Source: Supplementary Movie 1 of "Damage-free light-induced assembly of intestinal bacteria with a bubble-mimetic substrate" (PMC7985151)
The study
The authors fix a polystyrene bead, 100 µm across, to a glass-bottom dish, coat it with a 10 nm platinum film that absorbs laser light, and cover it with a water suspension of bacteria. They shine a near-infrared laser (1064 nm, continuous) from below through a 40x objective and study how the suspended bacteria respond.

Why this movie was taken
It records one irradiation at 27 mW over 300 s. The bacteria are Lactobacillus casei, a rod-shaped lactic acid bacterium about 1.2 by 0.5 µm, in water with a little non-ionic surfactant. They are stained with SYTO9 (green, live and dead cells) and propidium iodide (red, dead cells); this single-panel view is green fluorescence, seen with an inverted microscope. The file is labelled 20x, probably playback speed. There is no printed clock or scale bar; the exact frames of laser on and off are not given. The concentration is not stated for the movie, probably 1.43 × 10^8 cells/mL.

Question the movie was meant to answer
Does the distribution or motion of the bacteria change during laser irradiation, and if so, where and when?

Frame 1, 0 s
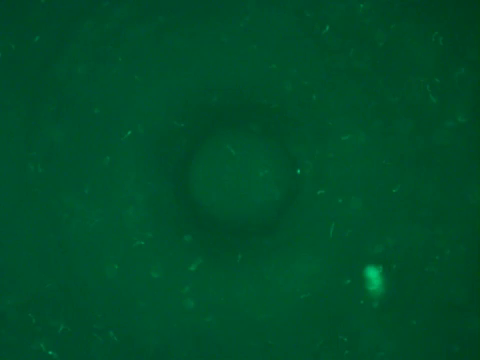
Lactobacillus casei cells hang in water around a fixed, platinum-coated bead, and at this moment they are dispersed, with no gathering at the bead. Single rods and short, sometimes bent threads lie scattered across the field. The threads are longer than one 1.2 µm rod when judged against the 100 µm bead, so they are probably chains of sister cells that stayed attached after division, as lactobacilli often do. Soft, blurred cells among sharp ones show that the population occupies several depths. One large, bright mass away from the bead is probably a pre-existing aggregate.

SYTO9 lights cells by binding their nucleic acids, whether they are alive or dead, so this view reports position but not viability. L. casei has no flagella and does not swim; undisturbed cells should only jitter by Brownian motion, settle slowly or ride currents. Any sustained, directed travel would therefore point to fluid flow or another physical force rather than chemotaxis.

The experiment asks whether heat from laser absorption in the platinum can drive such transport, perhaps through convection or a vapour bubble, and where the cells end up. The bead's dim rim carries only one bright spot and a few nearby cells, with no bubble visible. This is the baseline, though one frame cannot show motion or prove the laser is off.

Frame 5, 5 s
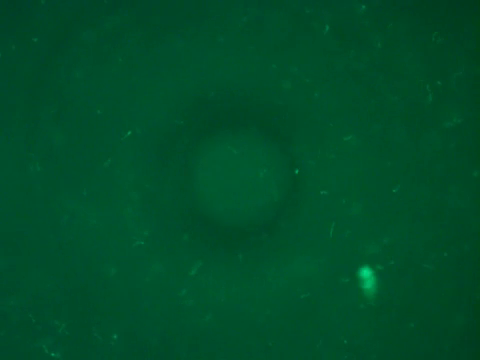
The suspension remains dispersed, with no gathering at the bead and no visible bubble, but one object now shows sustained travel. The large aggregate drifts steadily sideways, partly toward the bead, by about 5 to 6 µm judged against the bead's width. Brownian motion should barely move something that heavy, and L. casei cannot swim, so water is probably carrying it.

The flow is not yet a shared inward stream. Some threads between the aggregate and the bead hold their places, while others shift by only 2 to 3 µm, slightly away from the bead. The aggregate is blurred, so it probably lies at another depth, where the current may differ. That would fit early convection from a heated bead, but also residual flow after loading.

The bright spot stays at the rim, perhaps attached there. Several cells fade from view, which a small focus shift or vertical movement could explain, so this is not evidence of cell loss or death.

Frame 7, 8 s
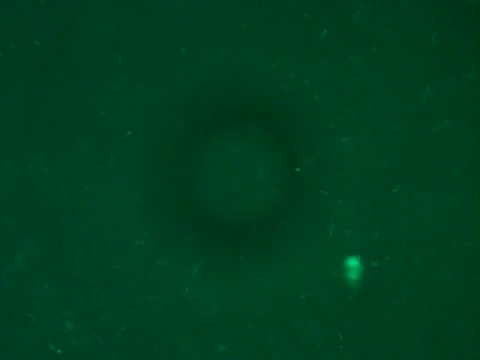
Water starts to be drawn toward the bead from several sides, and the start is abrupt: between 5 and 6 s the outer suspension, almost still until then, begins to move. The large aggregate travels about 16 µm, judged against the bead, almost straight at it, accelerating from about 1 to 9 µm/s. Some smaller cells and clumps in the outer field also shift inward, including ones on the opposite side of the bead. A uniform residual current would carry them all one way, so this favours bead-centred convection, probably because the platinum film has just begun to absorb the laser.

The diffuse fluorescence dims in the same step, most strongly over the bead, where about a quarter is lost by 8 s, and less far away. That pattern would fit heat weakening the dye's signal near its source, though redistribution of stained cells and optical effects of warm water remain possible. Faint cells are therefore not necessarily lost.

Several threads closer to the bead stay almost still. They probably lie on or near the glass, where flow is slow or adhesion holds them. No bubble is visible and the cells have not accumulated at the rim, so inward transport precedes any assembly.

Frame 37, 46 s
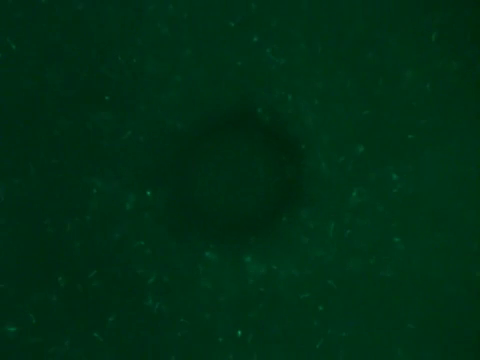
Convection around the bead now appears to have a strong vertical component. The large aggregate covers about 40 µm toward the bead in roughly 6 s, then slows sideways as it blurs into a broad, smooth disc beside the rim and disappears by about 24 s. Water heated at the platinum film probably turns inward flow upward there, lifting the aggregate out of focus. Blur alone cannot reveal the direction, and breakup is possible, though no shower of fragments appears.

Smaller cells and clumps follow, becoming more numerous around the bead, chiefly on the flank where the aggregate arrived and the adjoining side. They form a loose, uneven halo rather than a packed ring, so delivery still outpaces retention; the darker background may exaggerate the increase. A few threads hold their places throughout, supporting adhesion to the glass.

The rim's bright spot creeps roughly 20 µm along the edge, so my earlier suggestion that it was attached looks wrong. No bubble is visible.

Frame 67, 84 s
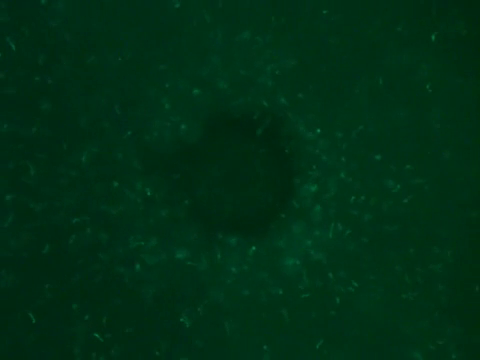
L. casei cells are now collecting around the bead from nearly all directions. The halo thickens gradually and spreads to flanks that were sparse at 46 s, though it remains densest on the side where the aggregate arrived and the adjoining side. Chains fixed to the glass also become about 1.5 to 3 times more distinct over this interval, probably as focus settles on the glass, so the extra cells seen far away are partly a focus effect. The strengthening of the halo relative to its surroundings is real transport, consistent with continued convection toward the heated platinum.

Retention near the bead is becoming plausible. A bent chain drifts inward at less than about 1 µm/s, far slower than the aggregate did, and a pair of bright cells or clumps lingers just outside the rim for roughly 25 s. Slow water near the glass and base of the bead could hold cells there, whereas an upward current could keep others circulating. Blurred cells among sharp ones suggest a halo several layers deep, but not a packed one. A few cells now overlap the bead's edge. Seen from below, they probably lie in the tapering gap between the sphere's overhang and the glass rather than above it.

One straight thread in the halo remains still, so it is probably stuck to the glass. No bubble is visible.

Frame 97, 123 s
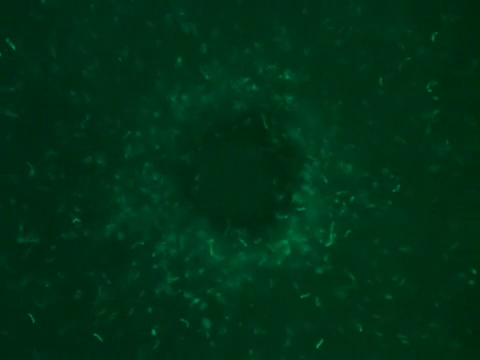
The drifting halo is condensing into an almost complete collar of L. casei around the bead, so retention now seems to be catching up with delivery. Cells gather on all flanks, most densely where the aggregate arrived and along the adjoining side, with the clearest thickening after about 103 s. A diffuse SYTO9 glow behind the sharp rods probably comes from cells stacked above or below focus.

Cells next to the rim are also slowing. One bright body creeps only about 10 µm in 39 s, changing from a dot to a short thread as if a chain seen end-on had tipped flat. A bent chain nearby barely moves over the last 13 s or so. Weak flow near the glass, crowding or adhesion could each explain this; division is far too slow to build the collar.

Several outer threads stay put, while the hazy population continues to rearrange. That fits ongoing convection above a nearly stagnant layer at the glass. I still see no bubble, though a small one could be hidden by the bead.

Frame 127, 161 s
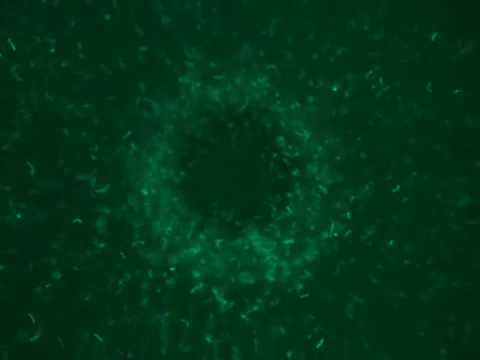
The ring of L. casei keeps gaining cells and now closes around the bead, so flow is still delivering more than the near-bead region loses. The SYTO9-stained population thickens most on the flank away from the aggregate's arrival side, which had lagged and now carries a broad glow of out-of-focus cells. Cells also press inward along the rim. After about 142 s, many short rods crowd over the bead's edge. Many are sharp, and the view is from below, so they have probably entered the gap under the sphere's overhang, which is tens of micrometres deep at the rim and narrows toward the contact point.

The ring is not a rigid deposit. Dense patches beside the bead shift and merge between moments, and a bent chain near the rim seems to creep at less than 1 µm/s before it is lost in the crowd. This suits a slow-flow pocket where the bead blocks the inward current near the glass, with crowding probably helping retention. Several outer threads remain fixed, supporting adhesion there. I see no bubble, so a visible one does not appear necessary for this gathering. SYTO9 alone cannot say whether these cells survive.

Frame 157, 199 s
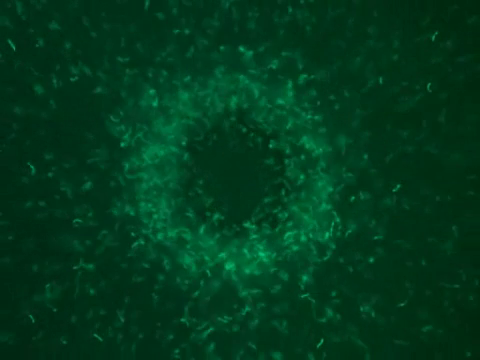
Convection is now filling the ring more than widening it: L. casei cells keep arriving, yet the outer boundary stays about half a bead diameter from the rim while the population inside thickens, most clearly after about 186 s. A fixed outer limit suggests that flow sets where cells gather, probably where inward-moving water slows and turns upward beside the bead, rather than cells simply piling outward from its surface.

The flanks are becoming more equal. The side opposite the aggregate's arrival, previously mostly haze, now resolves into many separate rods and chains, perhaps because cells have settled into focus, although a small focus change could contribute. More cells also overlap the bead's edge, leaving its centre clear.

Patches within the ring still rearrange, so it remains a crowded suspension rather than a solid deposit. Outer threads on the glass hold their places while unattached cells around them change, so supply does not look exhausted. I still see no bubble.

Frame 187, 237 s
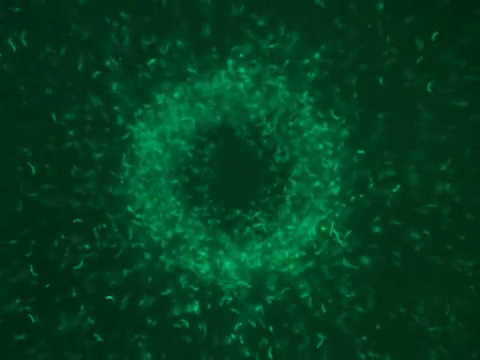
The convective trap is still filling: L. casei cells crowd into a more continuous, evenly populated ring, while its outer limit creeps outward by only about 4 µm and remains roughly half a bead diameter from the rim. SYTO9 signal strengthens between the individual rods, most clearly after about 218 s, and gaps close on the flank opposite the aggregate's arrival. Cells are therefore probably stacking through depth as well as packing sideways. Flow probably still sets most of the boundary, with crowding beginning to push it out.

The contents remain mobile. Dense patches keep rearranging, and the cells overlapping the bead's edge change from moment to moment, so they are not yet a fixed coat; the bead's centre stays clear. By contrast, a straight thread at the ring's outer edge holds its place throughout, and another thread lies against it by 237 s, perhaps snagged there. Glass adhesion can pin individual chains, but most of the ring seems to be held by slow or recirculating flow. Loose cells still populate the surroundings, and no bubble is visible.

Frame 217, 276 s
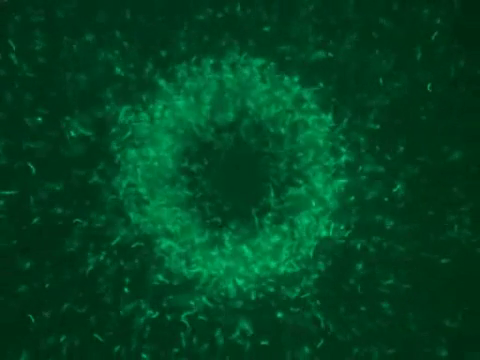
The convective trap is still holding and still filling, and the crowded ring of L. casei continues its slow outward creep. Its ragged outer edge moves about 3 µm farther out on average, unevenly, with one flank gaining perhaps 6 µm. Crowding probably helps push the boundary outward while slow or recirculating water keeps the cells together; cells just outside the ring also drift inward more slowly than before, although those farther away keep their speed. The SYTO9 signal becomes more continuous, especially from about 257 s, as gaps between clumps keep closing. Outer threads stay in place, so stage drift cannot explain this.

Retention still differs from cell to cell. The paired threads at the ring's outer edge stay together until about 263 s while their angle changes, as if tethered chains were being tugged by the flow; the advancing crowd then partly obscures them. From about 257 s, a thread over the bead's edge creeps only a few micrometres and may be adhering there. The bead's centre stays clear, no bubble is visible, and nothing disperses, so the driving flow has probably not stopped.

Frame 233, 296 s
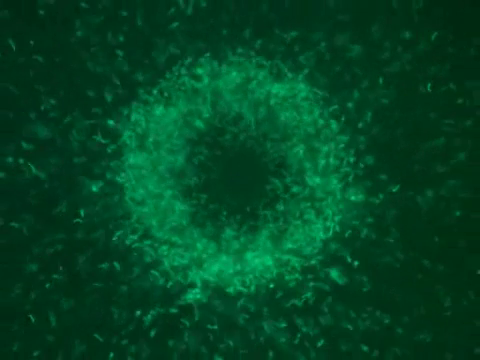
Convection is still delivering L. casei at close to full strength at 296 s. Two blurred clumps enter from different directions after about 282 s and travel roughly 90 µm toward the bead in 10 s, about 9 µm/s, similar to the first aggregate's approach. A looser cluster of threads on another flank moves inward more slowly, at around 3 µm/s, and reaches the ring's edge. Several outer threads remain fixed, so the faster clumps probably ride water above the slow layer at the glass.

The ring widens by only another 2 µm or so, although its edge stays ragged and its dense patches keep rearranging. The outward creep therefore continues slowly as new cells arrive. The thread over the bead's edge can no longer be followed, so its suggested adhesion is unsupported.

No bubble or dispersal is visible. The ring remains a dynamic, flow-fed accumulation, with no sign of saturation; whether it survives without heating remains untested here.

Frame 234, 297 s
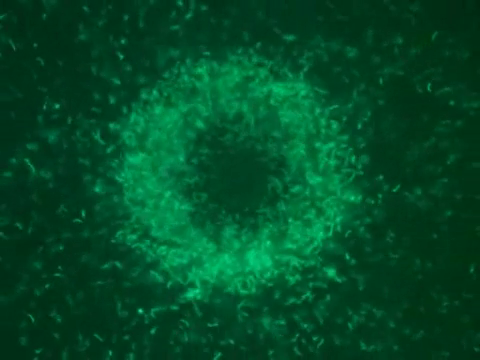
The inflow that built the ring falters within this single step, so heating has probably just ended. A blurred clump of L. casei beside the ring advances only about 3 µm, against about 9 µm in the step before, and cells across the outer field cover roughly two-thirds of their usual inward distance. That is what flow stopping partway through the interval would give. Cells along the ring's outer part no longer creep inward, and on all flanks they shift very slightly outward.

The diffuse SYTO9 signal also brightens by about a tenth, most over the ring and bead and least far away. No comparable jump occurs while the ring is filling. It reverses the dimming that accompanied the start of inflow, so fast recovery cannot be a change in cell number or bleaching; cooling is a plausible cause, but the movie carries no thermometer and no laser marker.

The ring keeps its shape, and its densest patches largely hold their places. Several outer threads stay fixed on the glass. No bubble appears.

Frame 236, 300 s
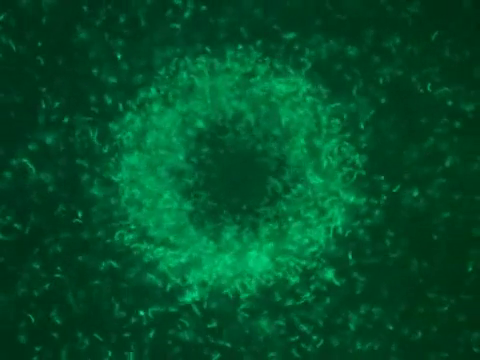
Inward transport has stopped and the ring is beginning to relax. The outer population, which had been moving in at about 3 to 4 µm/s, has no inward drift left. The clump beside the ring halts short of joining it. *L. casei* cells in and just outside the ring's outer part move outward together on every flank, by about 1.5 to 3 µm in 2.6 s, or roughly 1 µm/s. Chains stuck to the glass do not move, so neither stage drift nor a magnification change explains it, and Brownian motion would not carry neighbours the same way all round.

This is probably the response to the laser going off near 297 s: the convective inflow dies within a second or two, and the crowded cells, no longer held in, spread away from the bead. The dense crowd may be slumping outward along the glass, or the cooling water may briefly flow back; the frames cannot separate these. In other work, heated-surface convection that gathers *E. coli* also responds promptly to the laser being switched on and off [PMC8367256].

Most of the ring stays in place, its brightest patch barely moves, and the bead's centre remains clear. The assembly therefore outlasts the inflow by at least a few seconds. Still no bubble is visible.

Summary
*Lactobacillus casei* cannot swim, so water must carry it to the bead. At 0 s, SYTO9-stained rods and short chains lie dispersed, and a large aggregate drifts at only about 1 µm/s. Between 5 and 6 s material on several sides starts moving inward, and the diffuse fluorescence dims, most strongly over the bead. The aggregate reaches about 9 µm/s, then blurs beside the bead and vanishes by about 24 s. This fits convection: platinum heated by the laser probably warms water, which rises at the bead and draws in more along the glass.

A loose halo at 46 s becomes a nearly complete collar by 123 s and closes by 161 s. It then mainly fills in, and from about 210 s its outer limit, roughly half a bead diameter from the rim, creeps out by nearly 10 µm. Slow or recirculating water near the bead's base probably traps cells, helped by crowding, while patches keep rearranging. Outer cells still move in at 3 to 4 µm/s, and clumps at about 9 µm/s, until 296 s. The inflow then collapses by about 298 s, the fluorescence partly recovers, and the ring's outer part moves outward on all sides at about 1 µm/s. No bubble is visible.

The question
Yes: both distribution and motion change. Directed inward motion begins at 5 to 6 s and ends at about 297 s. Cells gather in a ring around the bead, not over its centre, as the frames at 0, 46, 161 and 276 s show. The abrupt start and stop, each paired with an opposite brightness change, strongly suggest laser on and off about 290 s apart, but neither is marked, and no unheated bead or uncoated control is shown. Convection is inferred from motion in one focal plane, and a small hidden bubble remains possible. In comparable work on *E. coli* at a laser-heated metal surface, shifting focus showed the flow reversing with depth, a toroidal circulation [PMC8367256]; that test is missing here.

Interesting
First, at least six chains stay fixed on the glass from 0 s while neighbours stream past, and most become several times more distinct between about 45 and 160 s. Focus settling on the glass is the likelier cause of the latter; greater dye uptake is another. Their immobility is certain, its cause unknown. Passivating the glass would test adhesion, and refocusing on these chains or recording both dyes would test the brightening.

Second, the bead's centre stays clear. A short thread lies within its outline at 0 s but is gone by 46 s, while later many cells enter the outer part of the outline, probably under the overhang. The narrowing gap, rising or hot water, or shadowing could exclude cells farther in. Confidence is low to moderate. Confocal stacks, tracer beads and a temperature-sensitive dye would separate these, and propidium iodide would show whether nearby cells die.

Third, the ring relaxes within seconds of inflow stopping, yet its densest patches barely move. So flow probably holds the edge, while settling, contact or entangled chains may hold the core. Confidence is moderate for the edge and low for the core. Recording longer after laser-off, and comparing single rods with chains, would test this.

